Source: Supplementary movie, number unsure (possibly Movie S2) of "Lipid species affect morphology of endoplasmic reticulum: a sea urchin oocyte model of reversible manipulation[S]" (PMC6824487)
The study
The authors change the levels of particular membrane lipids in living, unfertilized Lytechinus pictus eggs, by injecting enzymes or adding lipid vesicles, and examine the shape of the ER by confocal and electron microscopy.

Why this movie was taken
The file has no descriptive caption. It appears to be a confocal series of one egg whose ER is labelled with diIC18, a fluorescent membrane dye injected in an oil droplet (grey; brighter means more dye-labelled membrane in the optical section). If it is Movie S2, the egg was injected with diacylglycerol kinase (DGK), which converts diacylglycerol to phosphatidic acid, and the dye was used to test ER continuity; an untreated egg or one given another enzyme cannot be excluded. Single panel, 6 frames. It is unsure whether the frames are successive times or depths; no interval, clock or scale is given.

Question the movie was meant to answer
How is the labelled ER arranged in the egg, is it continuous, and does its appearance differ between frames?

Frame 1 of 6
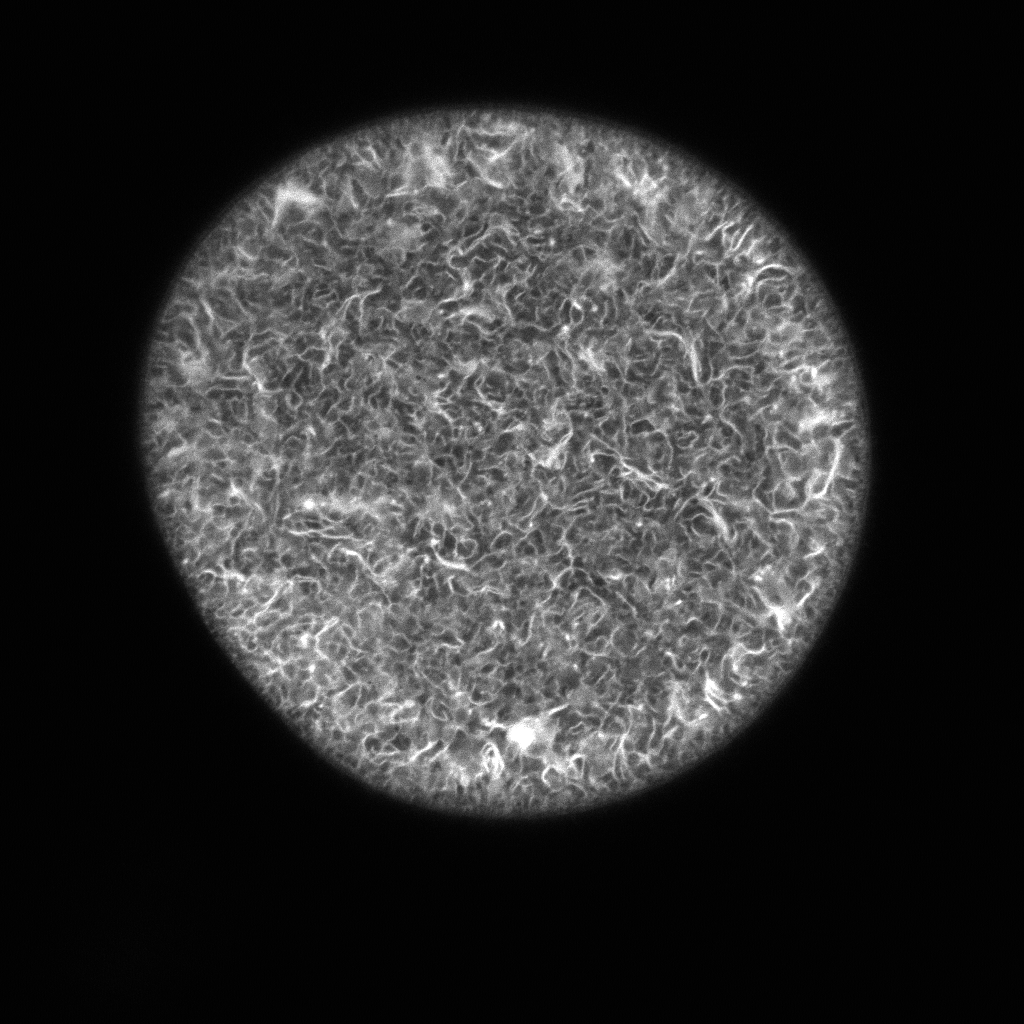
The endoplasmic reticulum (ER) of this unfertilized egg is one of its largest membrane systems, and here it fills the cytoplasm with densely packed, wavy membranes. In sea urchin eggs, the ER is known to form interconnected sheets and tubules that make lipid and protein and store the calcium released at fertilization. Its shape depends partly on lipids: diacylglycerol, with its small headgroup, favours negative curvature and membrane fusion. If this egg received DGK, diacylglycerol would be converted to phosphatidic acid. In earlier work this turned the fine ER of unfertilized sea urchin eggs into a coarse pattern within about 13 minutes, and in embryos into curved, stacked sheets at the expense of tubules (PMC3515572). Coarsening, more than breakup into vesicles, is therefore the change to look for.

DiIC18 moves from an oil droplet through connected bilayers, so label reaching every region suggests that the ER was continuous while the dye spread. One frame cannot show whether it is continuous now. Many curved lines are probably sheets cut edge-on, although some may be tubules, and hazy patches are probably sheets lying nearly flat in the section. Small unlabelled round spaces between them probably hold yolk granules and other organelles. A finer, dimmer texture marks the cortex, where cortical granules probably exclude dye. One intense mass near the cortex, with strands leading from it, may be clustered ER or concentrated dye. The network shows no general breakup into vesicles, but without a control I cannot tell whether its fineness is normal or already altered.

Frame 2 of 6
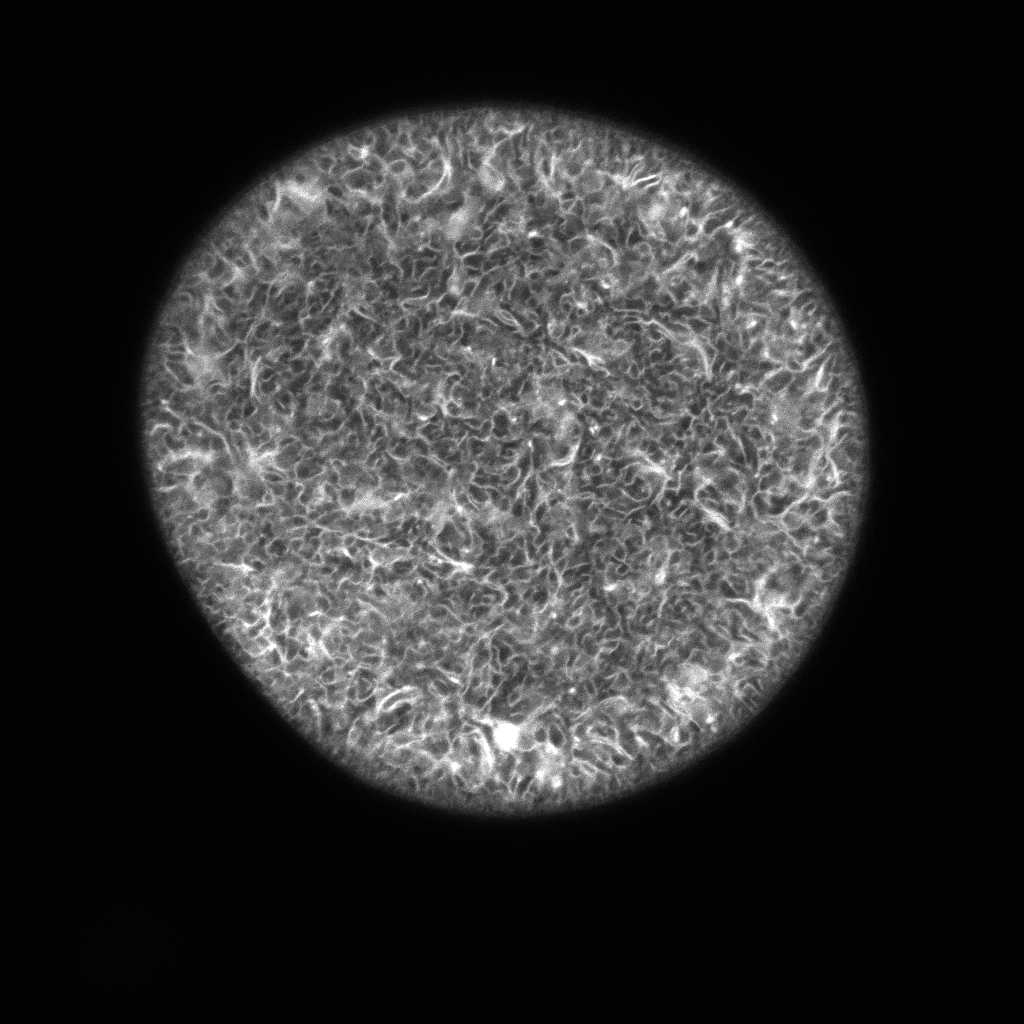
The ER keeps its overall organization while its fine pattern is replaced almost everywhere: most individual curved membranes cannot be matched, yet wavy profiles of similar form fill the cytoplasm. The way membrane is shared out across the egg is far more stable. Membrane-rich and membrane-poor zones stay where they were, among them a hazy patch deeper in that remains about 40% brighter than the typical cytoplasm. Some thick assemblies also persist, including the intense mass near the cortex with its radiating strands, a star-like junction beneath another part of the cortex and a long curved bundle deeper in. They are displaced in different directions, the mass by about 2% of the egg's diameter while the egg outline barely moves, so drift of the whole egg does not explain the change.

If these are successive times, cytoplasmic movement and membrane sliding, fusion and fission are probably reshaping individual membranes inside zones that hold their place. If they are neighbouring depths, tilted sheets would also appear shifted, zones thicker than the step would persist, and the nearly constant egg outline excludes only a large depth change. The ER shows no obvious fragmentation and no coarser texture, although present continuity and any effect of DGK remain untested.

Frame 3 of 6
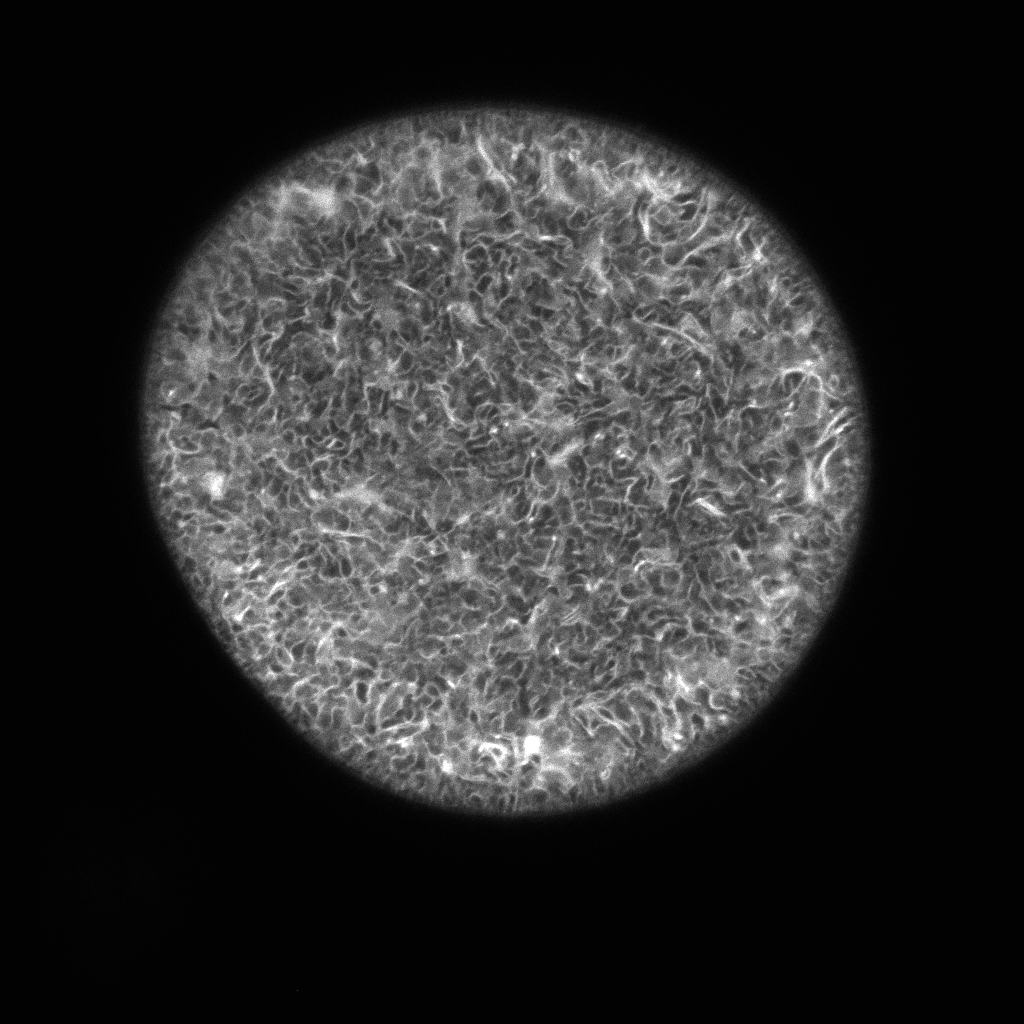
The ER again replaces most of its fine pattern while the egg keeps its outline and its dense network, and membrane-rich zones stay in place, including the hazy patch deeper in. Some compact assemblies change more. The intense mass near the cortex covers about half its former area, has lost most of its radiating strands and now has looped membrane beside it. It lies about one of its own widths from where it was, opposite to its first shift, although the egg hardly moved. Either it moved within the cytoplasm or this is a different part of a cluster, or a second body. The star-like junction is no longer recognizable, whereas a short thick bundle and probably the long curved one remain, shifted a little. Lasting position therefore belongs more to broad zones than to thick assemblies as a class.

Closely spaced parallel profiles, clearest in curved bundles beneath one side of the cortex, are probably neighbouring sheets cut edge-on. Curved stacks are what DGK produced in sea urchin embryos (PMC3515572), but parallel profiles were already present in the first frame and the overall texture has not coarsened. In time, sheets could be sliding, tilting and reconnecting; in depth, the section could simply be leaving some assemblies and entering others. Overall label is about 5% dimmer, which could be bleaching or depth and need not mean lost membrane. There is no sign of ER breakup, but continuity and any DGK effect remain untested.

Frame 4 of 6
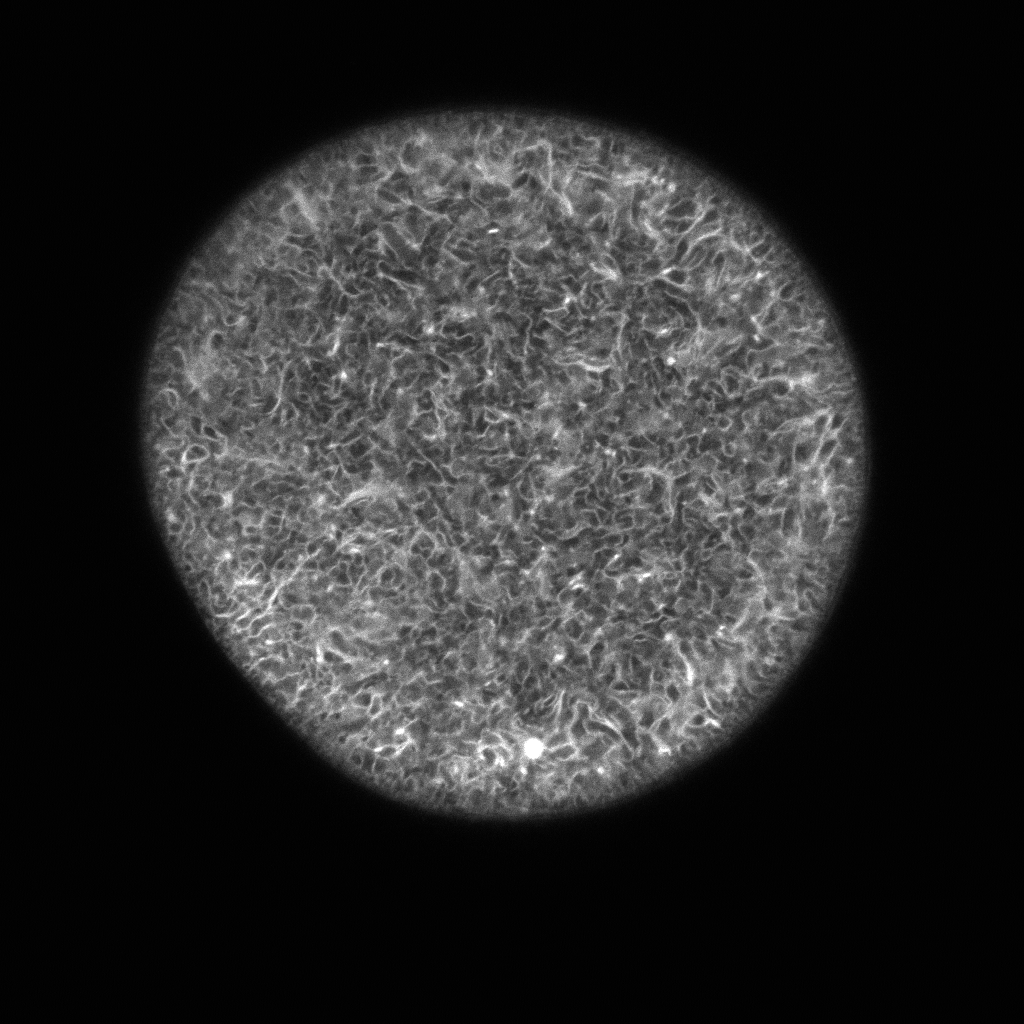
The ER keeps its dense, wavy form as most individual membranes are again replaced, and the turnover now includes thick assemblies that had lasted since the first frame. The long curved bundle and the short thick one can no longer be recognized, while long, nearly parallel strands now run inward from another part of the cortex. The deeper hazy patch behaves differently: it stays in place and now shows a curved, fibrous edge, as expected if sheets there are cut more nearly edge-on. Bundles beneath the opposite cortex and a folded group near the intense mass persist in altered form, so bundling recurs even though few bundles last. Neighbouring sheets probably stack and separate repeatedly, or the section is passing through different stacks.

The intense mass stays almost in place, with looped membrane still beside it, but now has a smooth, round outline, only about 2.5% of the egg's diameter across. That makes a small dye-rich droplet or dye aggregate as likely as the clustered ER I suggested first. It is too small to be the whole injected drop: earlier injections used 2–8 picolitres of oil, 16–25 µm across as a sphere, and such a drop appeared dark (PMC3515572). A fragment of that oil remains possible. Label, again a little dimmer overall, still reaches all regions without general vesiculation or coarsening; present continuity and any DGK effect remain untested.

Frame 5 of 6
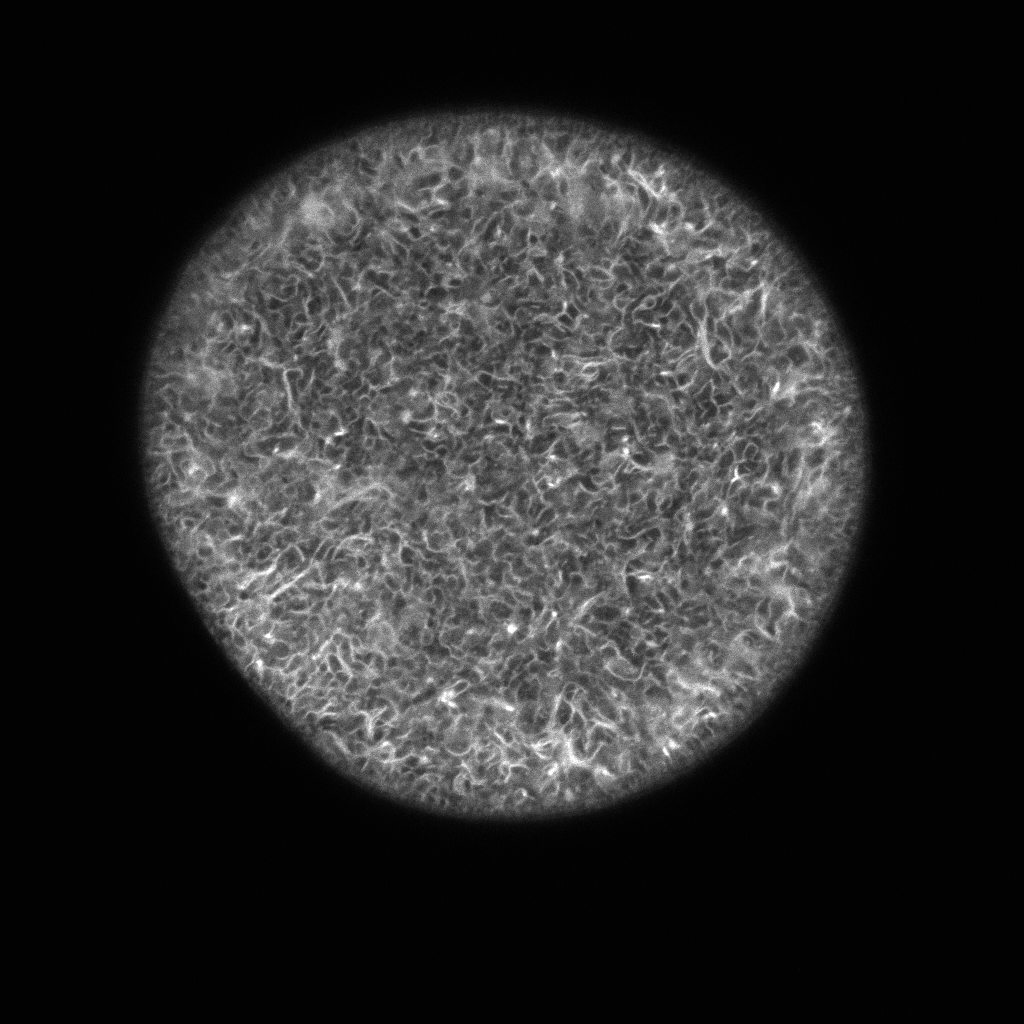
The ER again keeps its dense, wavy organization while most individual profiles are replaced, but several larger assemblies remain recognizable. The nearly parallel strands running inward from one part of the cortex persist, shortened and rearranged. Deeper in from them, the hazy patch that has held its place since the first frame is now drawn out as a curved band. On the other side of the egg, a thick curved profile lies where the long curved bundle was before it disappeared; it may be the same stack returning to the section or a new one. Membrane-rich zones therefore outlast the fine network within them, whereas individual stacks do so unreliably.

The round, intense mass near the opposite cortex is gone. Close by, about 5% of the egg's diameter away, the folded group has given way to thick, branching strands that converge on a bright junction. The mass probably left the optical section, by moving or because the section changed depth; emptying its dye into the ER is possible, but no clear local brightening supports that. The junction shows that ER can cluster here without any droplet, so the first frame may have combined a dye-rich body with an ER cluster.

The label stays widespread and no dimmer than in the previous frame, without vesiculation or coarsening; continuity and any DGK effect remain untested.

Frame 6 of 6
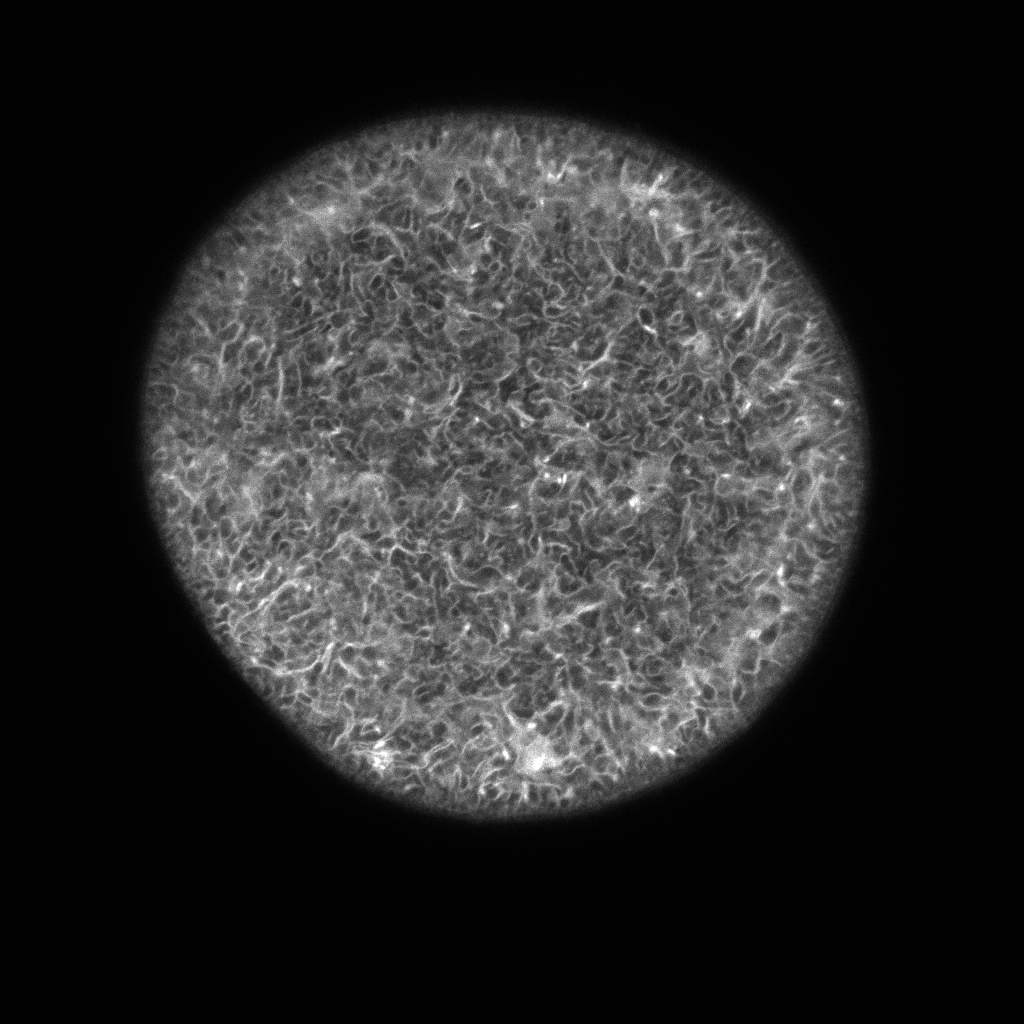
The ER keeps its dense, wavy network to the end of the series while most fine membranes are once more replaced. Near the cortex, the branching junction is replaced by a broader, hazy patch with a bright core and thick strands leading inward. The patch lies about 5% of the egg's diameter from the junction but almost exactly where the round mass was two frames ago. It could be the same ER cluster shifted or cut through a flatter part, or a cluster around the earlier mass that has come back into the section. This part of the outer cytoplasm has been membrane-rich in every frame, so it is probably a lasting site of clustered ER, whatever the round mass was.

Elsewhere, the nearly parallel strands give way to curved bundles around a mesh of smaller loops, while a diagonal bundle deeper in probably persists. The hazy patch beyond the strands is still present, though fainter.

Across all six frames, individual membranes change but membrane-rich zones keep their places and the spacing of the network stays the same. There is neither vesiculation nor the progressive coarsening reported after DGK (PMC3515572). That fits a connected ER whose membranes shift locally, but a changing depth could give similar replacement, and a late or very short series could miss coarsening. Without photobleaching or a control, present continuity and any DGK effect remain untested.

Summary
The endoplasmic reticulum (ER) of this unfertilized egg forms a dense system of wavy membranes, probably mostly sheets with some tubules, threaded between unlabelled spaces that probably hold yolk and other organelles. In sea urchin eggs, it is known to make lipid and protein and to store the calcium released at fertilization. DiIC18 spreads within connected bilayers, so its presence throughout the section suggests broad connection during labelling.

No interval is given, so I can time events only by frame. From frames 1 to 6, the egg outline and general ER organization persist, while most fine profiles are replaced at each step. Membrane-rich zones hold their places throughout, including a hazy patch in the deeper cytoplasm that is drawn out as a curved band in frames 4 and 5, and a site near the cortex. Individual stacks last less long: a long curved bundle through frame 3, and strands running inward from the cortex in frames 4 and 5. An intense mass at the cortical site shrinks and shifts by about its own width between frames 2 and 3, becomes round in frame 4 and is absent in frame 5, where a branching junction lies nearby; in frame 6 a hazy cluster lies where the mass had been. Overall label dims by about 11%, mostly between frames 2 and 4, probably from bleaching or depth. Membrane movement and remodelling, or a changing section depth, could explain these differences.

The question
The movie answers this partly. All six frames clearly show how the ER is arranged: dense curved membranes throughout the cytoplasm, with bundles and hazy patches. Its appearance does differ, in fine detail at every step and in larger assemblies most clearly between frames 2 and 4 and between 4 and 5, but the broad distribution of membrane and the spacing of the network hardly change. Frames resemble each other less the further apart they are, as expected for ordered times or ordered depths, so I cannot say which they are. Continuity is supported by widespread label and the absence of general vesiculation, but not proven: membranes that separated after the dye spread would stay labelled.

The movie does not show what DGK does. In earlier work, DGK coarsened the ER of unfertilized sea urchin eggs within about 13 minutes and made curved, stacked sheets in embryos (PMC3515572), so lack of vesiculation says little about DGK. No progressive coarsening occurs across these frames, but the egg could be untreated, imaged after any change or imaged too briefly, and without a confirmed treatment or control I cannot tell whether its stacks are abnormal.

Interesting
First, the egg surface has no bright rim in any frame: label rises smoothly inward from the edge, although the ER just inside is strongly labelled. Dye may not pass readily from ER to plasma membrane, as expected if they are separate bilayers. I am moderately sure; dim edges could partly be optical. A plasma membrane marker in a second channel would test it.

Second, thick bundles and bright junctions recur in the outer cytoplasm, about 20% brighter on average than the deeper network, and particular zones stay membrane-rich while their fine membranes change. Something may hold ER in these zones, perhaps the cytoskeleton or the packing of yolk. The pattern is clear, the cause a guess, and uneven illumination could add to the broadest differences. Timed z-stacks with actin or microtubule inhibitors would test it.

Third, small intense spots and short dashes seem somewhat more frequent in frames 4 to 6, with about 18 compact spots per frame against about 12 in frames 1 to 3. They could be dye-bearing vesicles, lipid droplets or folded ER. My confidence is low because the counts are small and depth may differ; faster imaging with endosome and lipid-droplet markers, plus local photobleaching to test connection, would help.

